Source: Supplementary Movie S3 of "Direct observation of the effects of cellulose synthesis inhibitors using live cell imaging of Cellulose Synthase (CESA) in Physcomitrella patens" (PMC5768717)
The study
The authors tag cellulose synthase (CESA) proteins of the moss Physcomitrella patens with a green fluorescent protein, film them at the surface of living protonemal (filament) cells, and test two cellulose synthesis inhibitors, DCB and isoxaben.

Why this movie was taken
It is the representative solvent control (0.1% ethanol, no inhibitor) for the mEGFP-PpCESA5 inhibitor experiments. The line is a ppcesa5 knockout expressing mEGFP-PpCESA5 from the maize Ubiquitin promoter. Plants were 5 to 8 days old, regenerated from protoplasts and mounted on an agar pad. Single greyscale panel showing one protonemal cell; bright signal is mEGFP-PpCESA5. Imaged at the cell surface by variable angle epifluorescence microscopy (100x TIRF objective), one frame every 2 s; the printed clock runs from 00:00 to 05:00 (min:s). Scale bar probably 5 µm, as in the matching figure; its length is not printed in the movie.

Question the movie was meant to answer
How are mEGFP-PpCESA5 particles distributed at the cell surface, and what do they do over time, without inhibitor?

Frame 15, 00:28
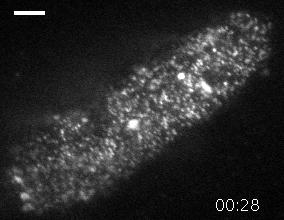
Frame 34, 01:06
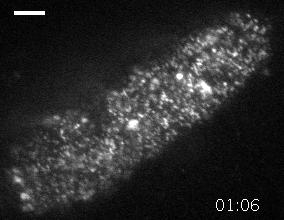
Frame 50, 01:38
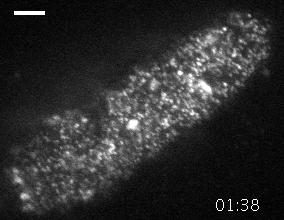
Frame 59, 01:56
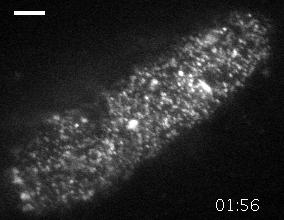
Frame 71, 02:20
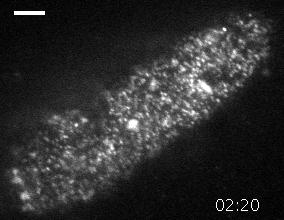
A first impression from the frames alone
One cortical site near the rod hosts a CESA5 compartment for most of the movie, by reuse or by return of the same body. The notes treat these as separate visits, but their positions nearly coincide. The frames show a flare at 00:20, a round compartment from about 00:28 to 02:10, and a dim remnant with a brief recovery at about 02:18-02:40. A bright spot then persists from about 03:08 to 05:00. All lie within roughly 1 µm of each other, although the cell surface offers many other places. In other plants, Golgi and small CESA compartments pause at cortical sites. My inference is that a lasting cortical landmark captures compartments repeatedly, or that one body is held on a tether long enough to sink and return. Either would mean docking is spatially fixed rather than random. Crowding near the rod could produce some overlap by chance.

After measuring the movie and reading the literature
Bright bodies share one patch, possibly by chance
In one living moss cell, bright restless bodies carrying a cellulose-making enzyme sat within about a micrometre of the same surface spot during most of a five-minute movie, but only one pair of visits overlaps and chance alone would often produce that.

The test that matters most went against the proposal. If the cell surface had a fixed docking spot, bright bodies should return to it more often than chance allows. After joining fragments of the same spot, this cell shows 11-13 mobile bright episodes, and only one pair lies within 1 µm: the pair the first reader noticed. Random placement gives at least one such pair in 28-37% of trials over the whole cell, and in 49-60% within the zone around the site. One pair in one cell has little power, so a landmark is unsupported rather than excluded.

The underlying sighting is partly right. A round body appears abruptly at 00:26, wobbles in place until 02:10, and drops within one frame to a dim spot. The spot brightens briefly at 02:30, and from about 03:06 a brighter spot lasts, with dips, to the end. The three centroids lie 0.4-0.9 µm apart, while drift stays below 0.1 µm. Yet the two bright stays are 0.9 µm apart, more than either wanders, and the interval between them is no brighter than a fifth of the cell surface. Continuous occupation is therefore not seen.

What does stand out is restlessness. Three of 85 tracks lie here, and they rank at the 94th to 99th percentile for step size, 167-291 nm against a median of 20 nm. Frame-to-frame change peaks at the site in 11 of 12 windows. That exceeds a local null, but the null treats windows as independent although two long stays fill most of them. The late spot thus looks more like a loose compartment than a membrane complex, unless the detector was switching between neighbours.

I first favoured a busy zone beside the rod. That weakened: with the zone set by the rod itself, 5 of 13 episodes fall in 19% of the area, and 3 of 11 without the site.

One slow body that sinks and returns remains plausible. It would explain the shared restlessness, but a single focal plane cannot follow it. Docking, tethering and the identity of the bodies are all untested.

Other movies do not help: 2 of 4 show one patch barely above a biased null, 2 of 4 none.

The paper does not mention such bodies in the text, Figs 2, 4 and 5 or supplement that I examined. Arabidopsis CESA compartments already pause and wobble at the cortex, and moss organelles move slowly with low persistency. This is expected behaviour seen in one moss cell, and a weak lead.

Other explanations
One body that sinks and returns, tethered or merely slow (about 32%). For: restless in all three episodes; frame 67 is a dimming with a 0.7 µm shift, not a seen departure; the late spot is sometimes body-like. Against: no visible continuity for 26 frames; sizes could not be matched. Needs a second focal depth; cannot be run here.

Fixed landmark capturing successive compartments (about 9%). For: window occupancy, with the bias above. Against: merged-episode test; 0.9 µm offset; no cytoskeleton or ER marker.

A busy zone beside the rod that makes overlap likely. This was my first reading and is weakened: 10 of 15 unmerged episodes fell in a zone drawn after seeing the data, but with a zone fixed by the rod and fragments merged it is 5 of 13 (P=0.085; 5 of 11, P=0.042 at the highest threshold), and 3 of 11 without the site itself (P=0.35). It counts as part of the chance explanation, not separately.

Late spot is one or more membrane CSCs (about 9%). For: fitted width 623 nm, not larger than ordinary puncta at 670-837 nm. Against: its steps are among the largest in the movie, though detector switching between neighbours could inflate them.

Drift or splice: excluded.

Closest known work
Nearest: PMC10656550 (opened), Arabidopsis: Golgi membrane attaches to cortical microtubules and leaves CesA compartments there; it also reviews Golgi pausing and erratic small CesA compartments. Same: CESA bodies lingering and wobbling at the cortex. Differs: plant, markers; passages read do not report repeated use of one patch. What is left as new: only that such lingering bodies are visible with CESA5 in one moss protonemal cell.

PMC8745698 (opened), Arabidopsis: CSC vesicles pause 60-90 s before moving; 78-85% of insertions coincide with microtubules. Differs: small vesicles; no return to a site in the passages read.

PMC3476433 (opened), Physcomitrella: organelles including Golgi move at 29-75 nm/s with low persistency, so a Golgi-like body lingering for minutes is unsurprising. No CESA marker.

PMC7322076 (opened): Golgi capture and release of ER exit sites; analogy only.

PMC11641006 (opened): CESA-deficient moss; no matching trafficking data in the passages read.

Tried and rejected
Episode clustering without merging: 3-10 pairs, apparently above chance; rejected because fragments of one spot count as pairs. Merged, 1 pair remains and the excess vanishes.

Busy zone beside the rod: weakened once the zone was fixed by the rod and the site left out.

Step sizes compared across movies: rejected, as resampling and pixel locking inflate steps to about 120-150 nm.

Body hopping at frame 66 to (174,62): that spot existed earlier and was brightening before the body dimmed; not supported.

Shared wobble with neighbours: step correlations -0.15 to 0.31; no common motion.

Size or volume match of body and late spot: unstable from clipping and crowding.

